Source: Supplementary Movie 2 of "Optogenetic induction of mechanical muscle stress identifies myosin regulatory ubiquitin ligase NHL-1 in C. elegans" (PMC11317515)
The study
The authors built a transgenic worm strain in which blue light acts directly on body wall muscle, and use it to study how muscle handles mechanical stress and keeps its proteins in order.

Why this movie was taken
It tests worms that have already been through the light treatment. The worms carry myo-3p::ChR2(C128S;H134R), a slow-closing variant of the light-gated channel channelrhodopsin-2, in body wall muscle, and were given all-trans retinal, the cofactor the channel needs. They first received 10 blue light pulses of 5 s, separated by 20-min dark phases (about 3 h in total). They are then filmed on a plate while given another 5-s blue pulse. Single greyscale bright-field view of several young adults; no fluorescent marker is shown. The printed clock runs from 0 to 19.971, apparently seconds. When the pulse falls within the movie is not stated. No scale bar.

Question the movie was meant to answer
After the earlier pulses, does a further blue light pulse change the worms' body shape or movement, and if so, how and when?

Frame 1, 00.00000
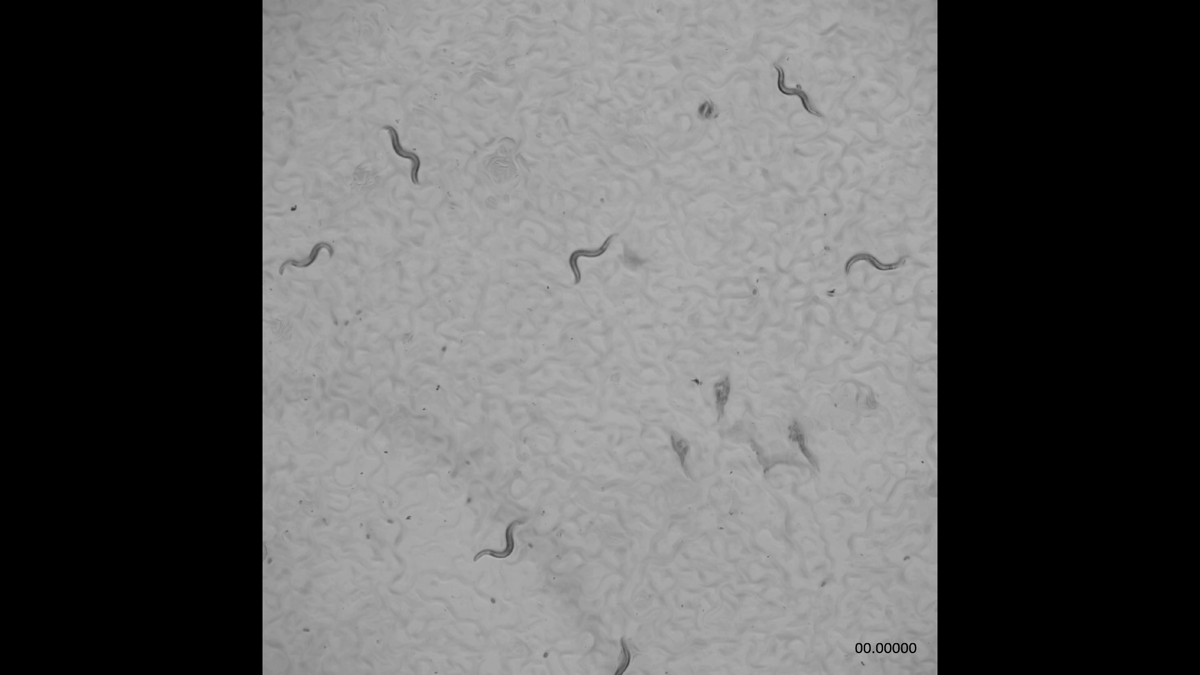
Each worm moves with body wall muscle, 95 cells in four lengthwise quadrants attached through the epidermis to an elastic cuticle and working against pressurised body fluid. In normal *C. elegans* crawling, cholinergic motor neurons excite muscle on one side while GABAergic neurons relax the opposite side, so dorsal and ventral bends travel along the body and push it over the agar.

The light-gated channel bypasses this circuit. With retinal bound, a blue pulse should let cations into all body wall muscle cells at once, depolarise them, open voltage-gated calcium channels and drive actomyosin contraction on both sides together, which would shorten and stiffen the body. Because this variant closes slowly, contraction should far outlast the pulse: in other work its relaxation time constant was about 840 s (PMC5794093). The test is whether muscle still responds this way after ten earlier rounds.

At clock 0 the six worms fully in view, and the visible part of a seventh at the edge, hold smooth alternating bends without obvious shortening, coiling or kinks. Their muscles can therefore still hold opposite sides at different lengths, so the earlier pulses have left no obvious lasting whole-body contracture. Three blurred, tapering bodies between the right-hand, central and lowest worms may be further animals partly buried in the agar. Winding tracks cover the lawn, recording earlier crawling, but one frame cannot show whether the worms are moving now.

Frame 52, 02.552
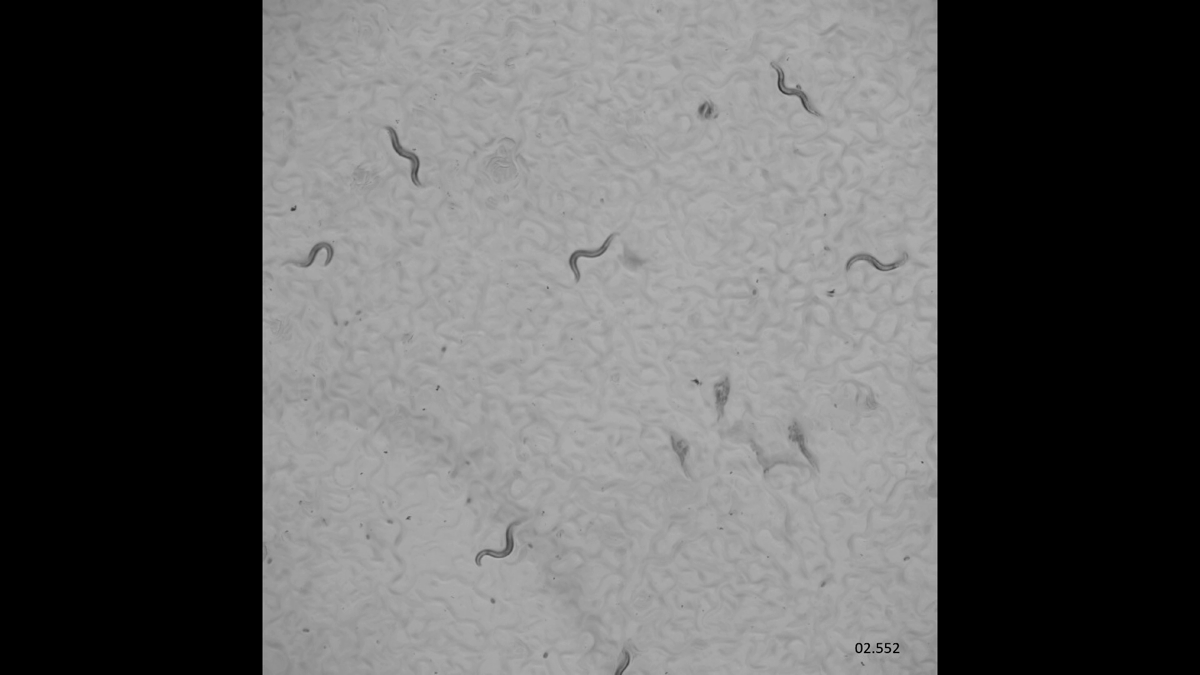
The worms are still under their own neural control, and each moves differently, which argues against a shared, light-driven contraction so far. The worm nearest the left edge barely moves for about the first second, then slides along its own curved path. Its leading end curls into a tight hook while its tapered rear follows, with no clear loss of body length. This probably is forward crawling, with muscle on one side shortening as the opposite side lengthens.

The lowest fully visible worm bends only one end, late in the interval, while the rest of its body stays put. The partly visible worm withdraws toward the edge, and the others make only small shifts. Muscle after ten pulses can therefore still produce local bends and propulsion in some animals. The quieter worms may be dwelling on food or be fatigued; these frames cannot separate the two. Either the new pulse has not begun or it has not yet produced visible contraction.

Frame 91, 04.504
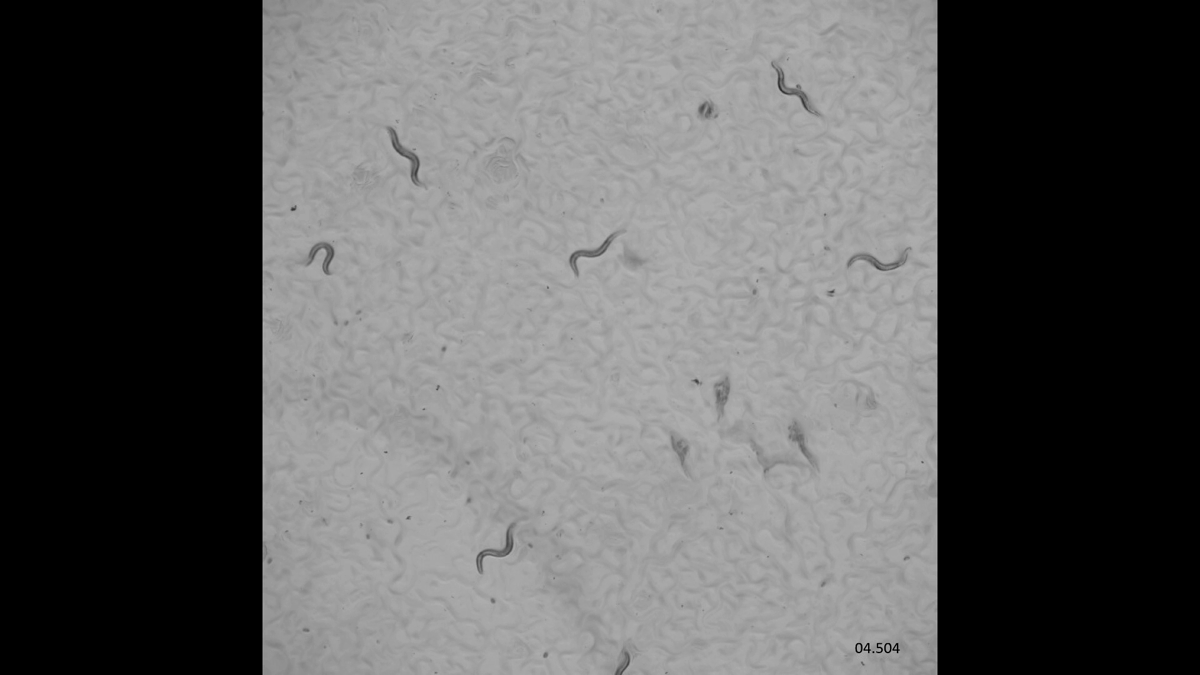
Body wall muscle is still driven locally, worm by worm, with no sign of the shared shortening expected if the channel were depolarising all four quadrants. The worm nearest the left edge keeps sliding along its own bend: its leading end lengthens the far limb of the arch while its thin rear is drawn in. The lowest fully visible worm now turns its earlier end-bend into slow progress, pushing that end onward as its tapered rear follows. Its muscles are therefore passing bends along the body, probably as forward crawling.

The central worm slips slightly toward its thinner end, probably a slow reversal if that end is the tail, and the right-hand worm slides a little outward while lifting its outer end. The upper two and the cut-off worm barely move. No worm clearly shortens or straightens, so motor neurons probably still set the pattern; either the light is not yet on or the muscle response is too weak to see.

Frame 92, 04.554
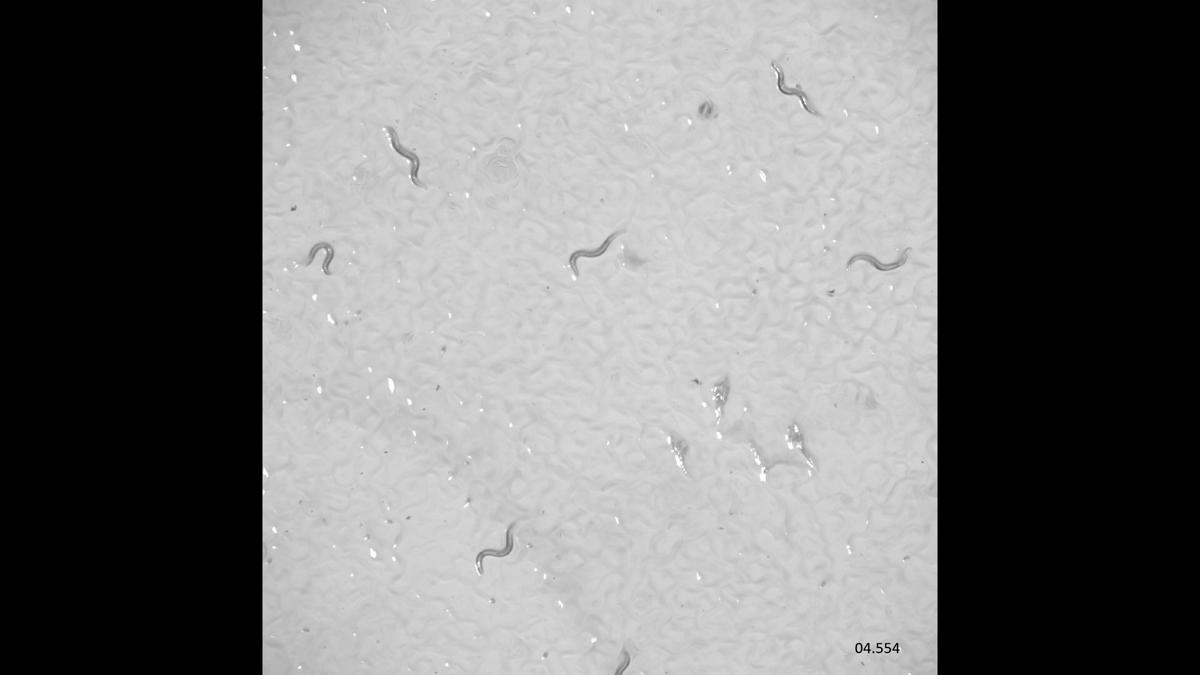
The blue pulse has probably just begun, but body wall muscle has not yet visibly responded. Within 50 ms the whole field brightens and fixed glints appear on the worms and agar, as expected if a second lamp had switched on; this is reflected light, not a signal from the muscle. All six whole worms and the cut-off one keep the same bends, length and position.

That lag fits the biology. Light should isomerise retinal and begin opening channels within milliseconds to tens of milliseconds, but the muscle must still depolarise, admit and release calcium, and build enough actomyosin force to deform a pressurised body. In other worms expressing channelrhodopsin in muscle, shortening typically develops over hundreds of milliseconds.

The earlier crawling and pauses now probably serve as the pre-pulse baseline, so the weak-response explanation offered earlier is no longer needed. Shared shortening from here on would point to the channel rather than to motor neurons.

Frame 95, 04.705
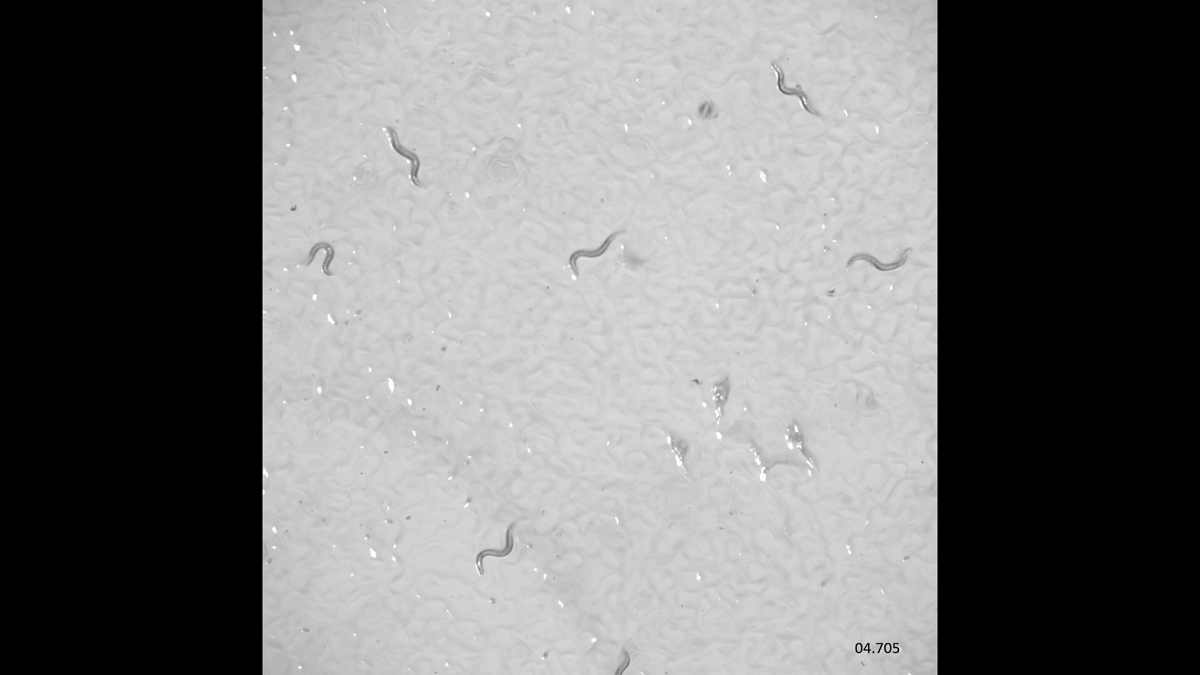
Body wall muscle still shows no visible contraction about 0.15 to 0.2 s after the probable start of the pulse. The extra light persists, but all six whole worms and the cut-off one keep the same length, bends and position to within the flicker between frames. Even the worm nearest the left edge, the most active crawler before the light, keeps its hooked arch.

This delay does not show that the channel has failed. Muscle cells are probably already depolarising and admitting calcium, but any force so far is too small or too recent to shorten the body against the stiff cuticle and internal pressure. The unchanged bends cannot show whether crawling has stopped, because at its earlier pace a worm would move only slightly in this time. A missing response after roughly another second would point instead to muscle made less responsive by the earlier pulses.

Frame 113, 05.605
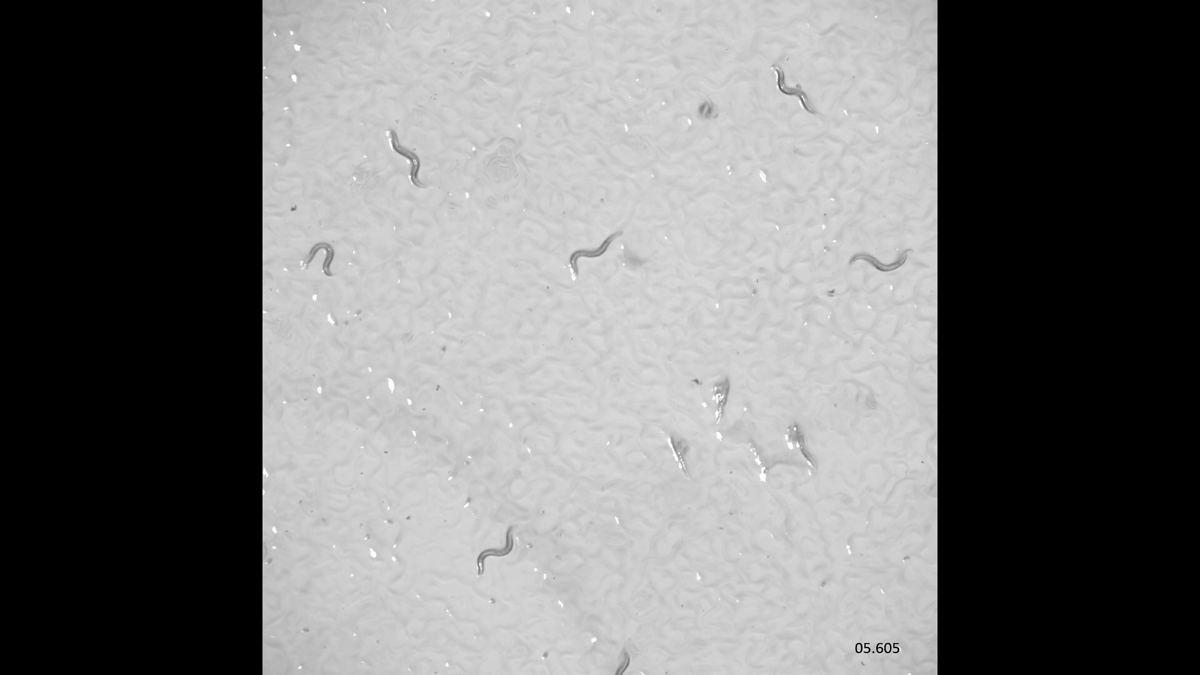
Body wall muscle now contracts along the whole body, so the channel and the contractile machinery still work after ten earlier pulses. Measured along its midline, the body is already shorter by about 11% in the upper right and lowest worms, and by roughly 3 to 5% in the upper left, central and right-hand worms. The left-edge worm draws in its thin rear end while its leading end holds still, so it is probably shortening too, although it was crawling until the light came on. Both ends draw in while the bends stay in place.

The three stationary bodies among the tracks respond as well. They had not moved before the light, but their free ends now pull in and their outlines become darker and firmer. They are therefore probably live worms partly buried in the agar, and because they were not crawling, their change cannot be a continuation of locomotion.

The change builds from about half a second after the light came on, consistent with calcium and actomyosin force accumulating across all four quadrants. Crawling, or a neural escape from blue light, should move a worm along its track; shortening without travel suggests opposing muscles are pulling together. Retained bends fit this, because balanced contraction shortens the body without straightening it.

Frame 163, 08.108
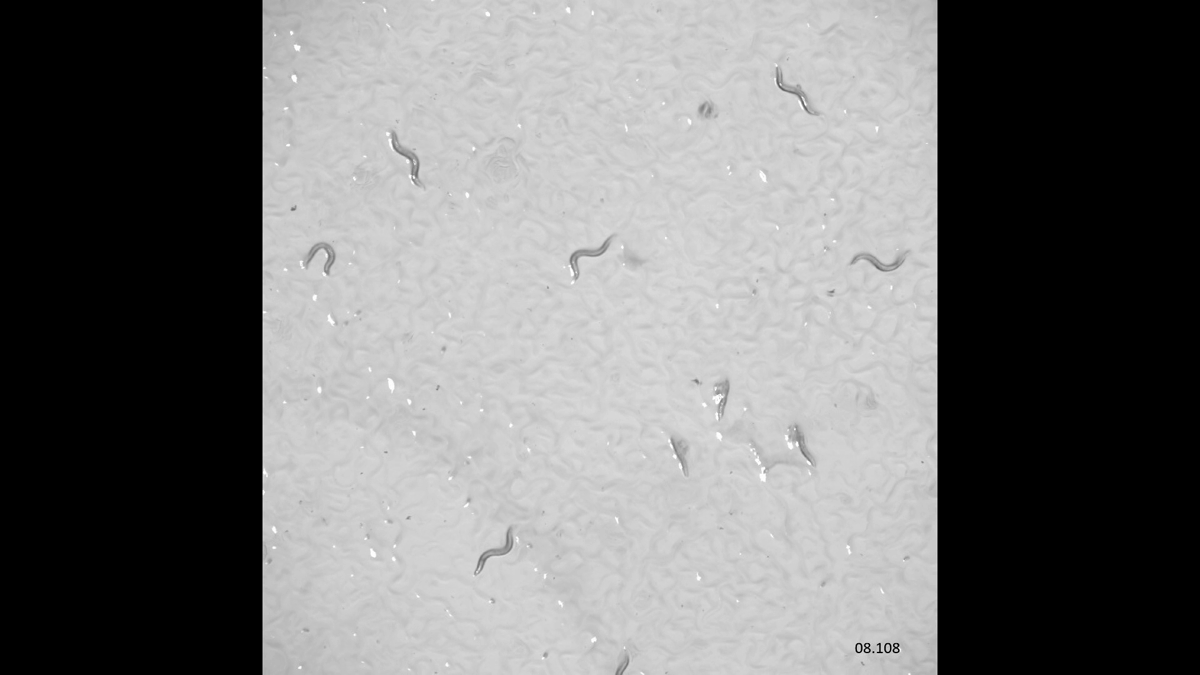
Body wall muscle completes its contraction and then holds it, and propulsion largely stops. By about 2 s after the light appeared the bodies are short and no longer shrinking: roughly 13 to 14% shorter in the upper right and lowest worms, 9% in the central worm, and 6 to 8% in the upper left and right-hand worms. Several are also slightly thicker, most clearly the lowest, as expected when longitudinal muscle squeezes a fluid-filled body of nearly fixed volume. The three partly buried worms reach their new, firmer shape over the same time and stay there.

The worm nearest the left edge is the best test of crawling: before the light it slid steadily along its track, but over these 2.5 s it makes no forward progress, and the hooked limb only opens slightly. Bends are no longer travelling along the other bodies either.

The bends near the ends loosen slowly, most clearly in the two upper worms and the lowest one. With all quadrants probably active, the dorsal-ventral difference that holds a bend seems to shrink.

The central worm shortens with the rest; then, in the last second or so, its thin end draws in further as its other end edges outward. That late part is sliding rather than a delayed contraction.

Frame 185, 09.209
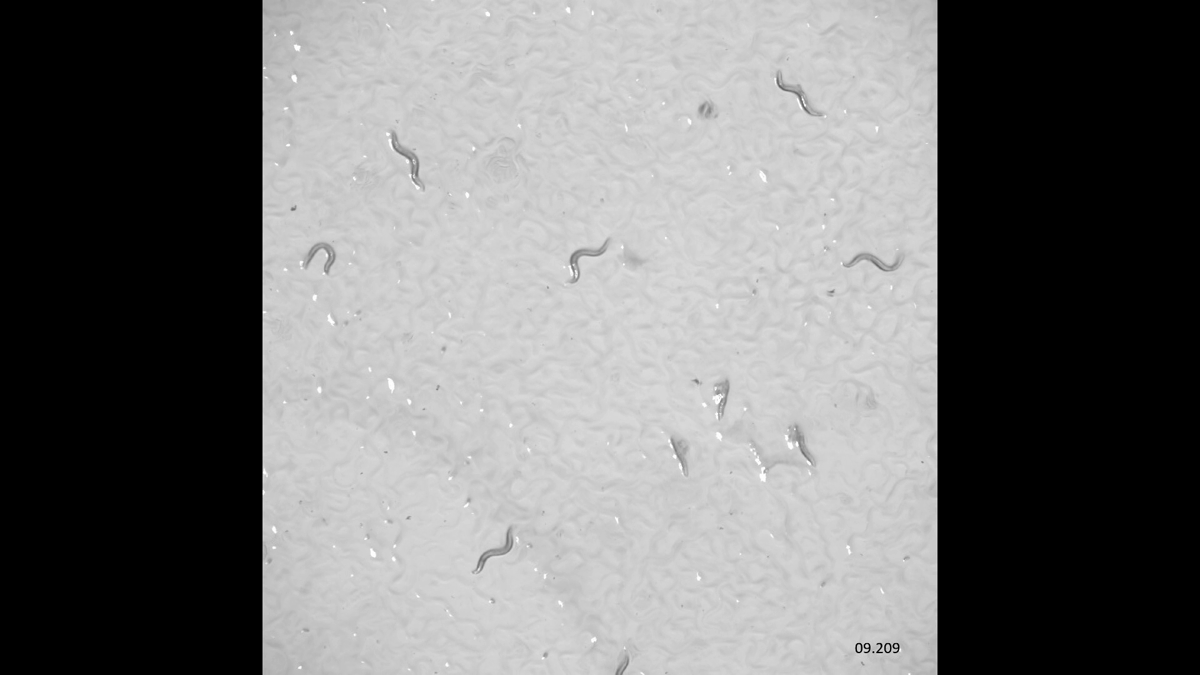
Some worms regain directed movement while the added light is still on, about 4.6 s after it appeared, yet none of the clearly measured bodies has re-lengthened. The motor circuit is therefore probably shaping bends on top of a muscle contraction that is still held, rather than after it has relaxed.

The central worm moves most, sliding by about a tenth of its length toward its thicker end as its thin end follows. The right-hand worm slides inward by nearly as much, and the upper right worm's upper end draws in as its lower end advances by a similar amount. One end trailing while the other leads indicates crawling rather than shared shortening or elastic recoil.

Recovery of movement is uneven: the upper left and lowest worms mainly rebend one end, while the worm nearest the left edge, the cut-off one and the three partly buried ones stay put.

Motor neurons could regain influence because the channel holds muscle at only partial force, leaving room to add more on one side. A modest fall in channel current or calcium entry could help; the movie cannot distinguish these, but the unchanged length argues against a large loss of drive.

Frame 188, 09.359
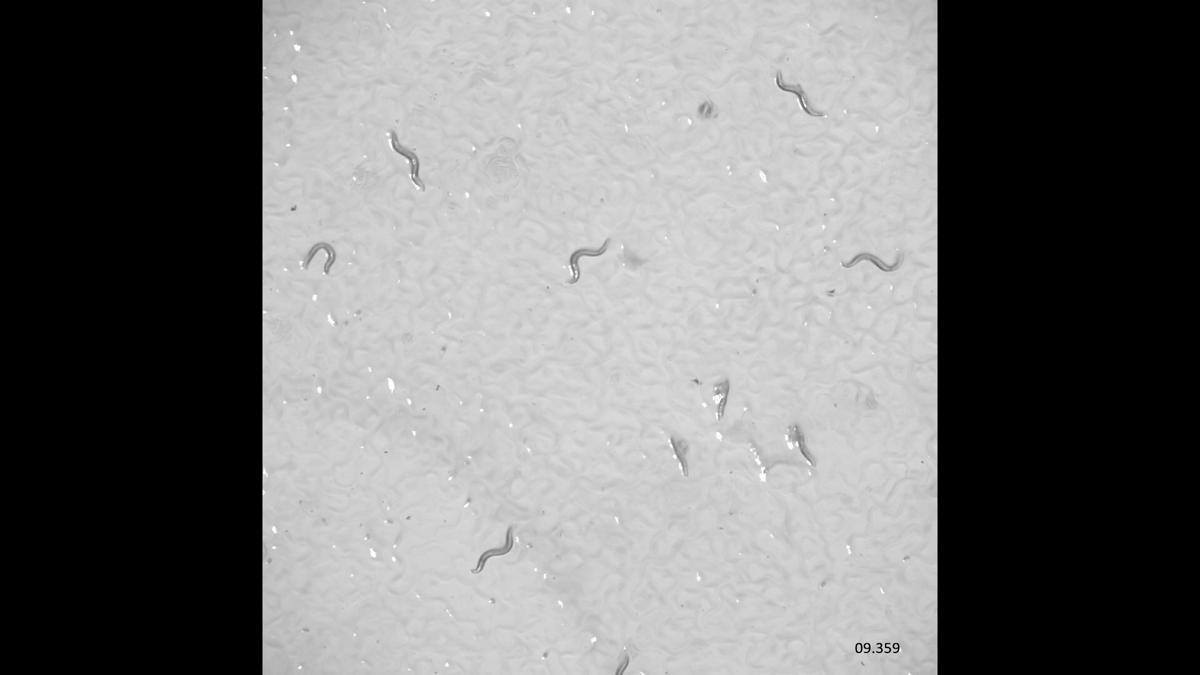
Body wall muscle holds essentially the same balance as at the last note, about 4.8 s after the light appeared. The added light and its glints persist, and in just 0.15 s no worm clearly shortens, lengthens or changes its bends. The right-hand worm at most creeps a little further inward with its curve intact, which fits slow crawling but is barely above the flicker. The movement regained earlier is neither clearly speeding up nor failing.

The end of the light should not release the muscle at once. In other work, muscle carrying this same channel variant stayed contracted for minutes after a 2-s or shorter pulse, with a relaxation time constant of about 840 s (PMC5794093), and C128S channels close early only under longer-wavelength light (PMC3080377). Continued shortening with slow crawling would therefore mean motor input superimposed on a held contraction.

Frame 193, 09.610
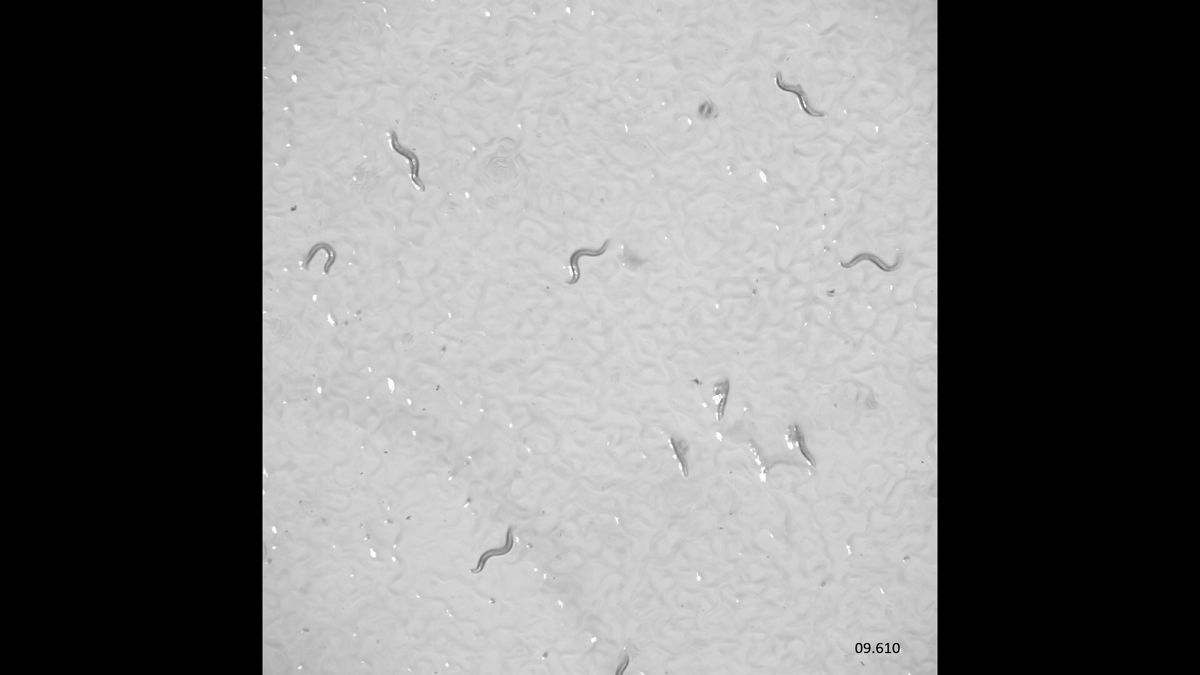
Body wall muscle is still lit and shows no relaxation, while motor neurons keep steering it in the right-hand worm. Its inward end advances slightly but steadily along its curve as the outer end follows a little, so it is probably crawling slowly rather than lengthening. This firms up the creep that was barely above the flicker in the last note. The upper right and central worms shift by too little to read alone, though in the direction they were already moving. The others hold their bends and length.

The added glints persist about 5.05 to 5.1 s after the light appeared, so the pulse runs slightly past its nominal 5 s on this clock. Movement in the right-hand worm therefore continues under light and cannot be a response to light-off. Because the bodies remain at their shortened length, this movement does not show that the channel's drive has faded.

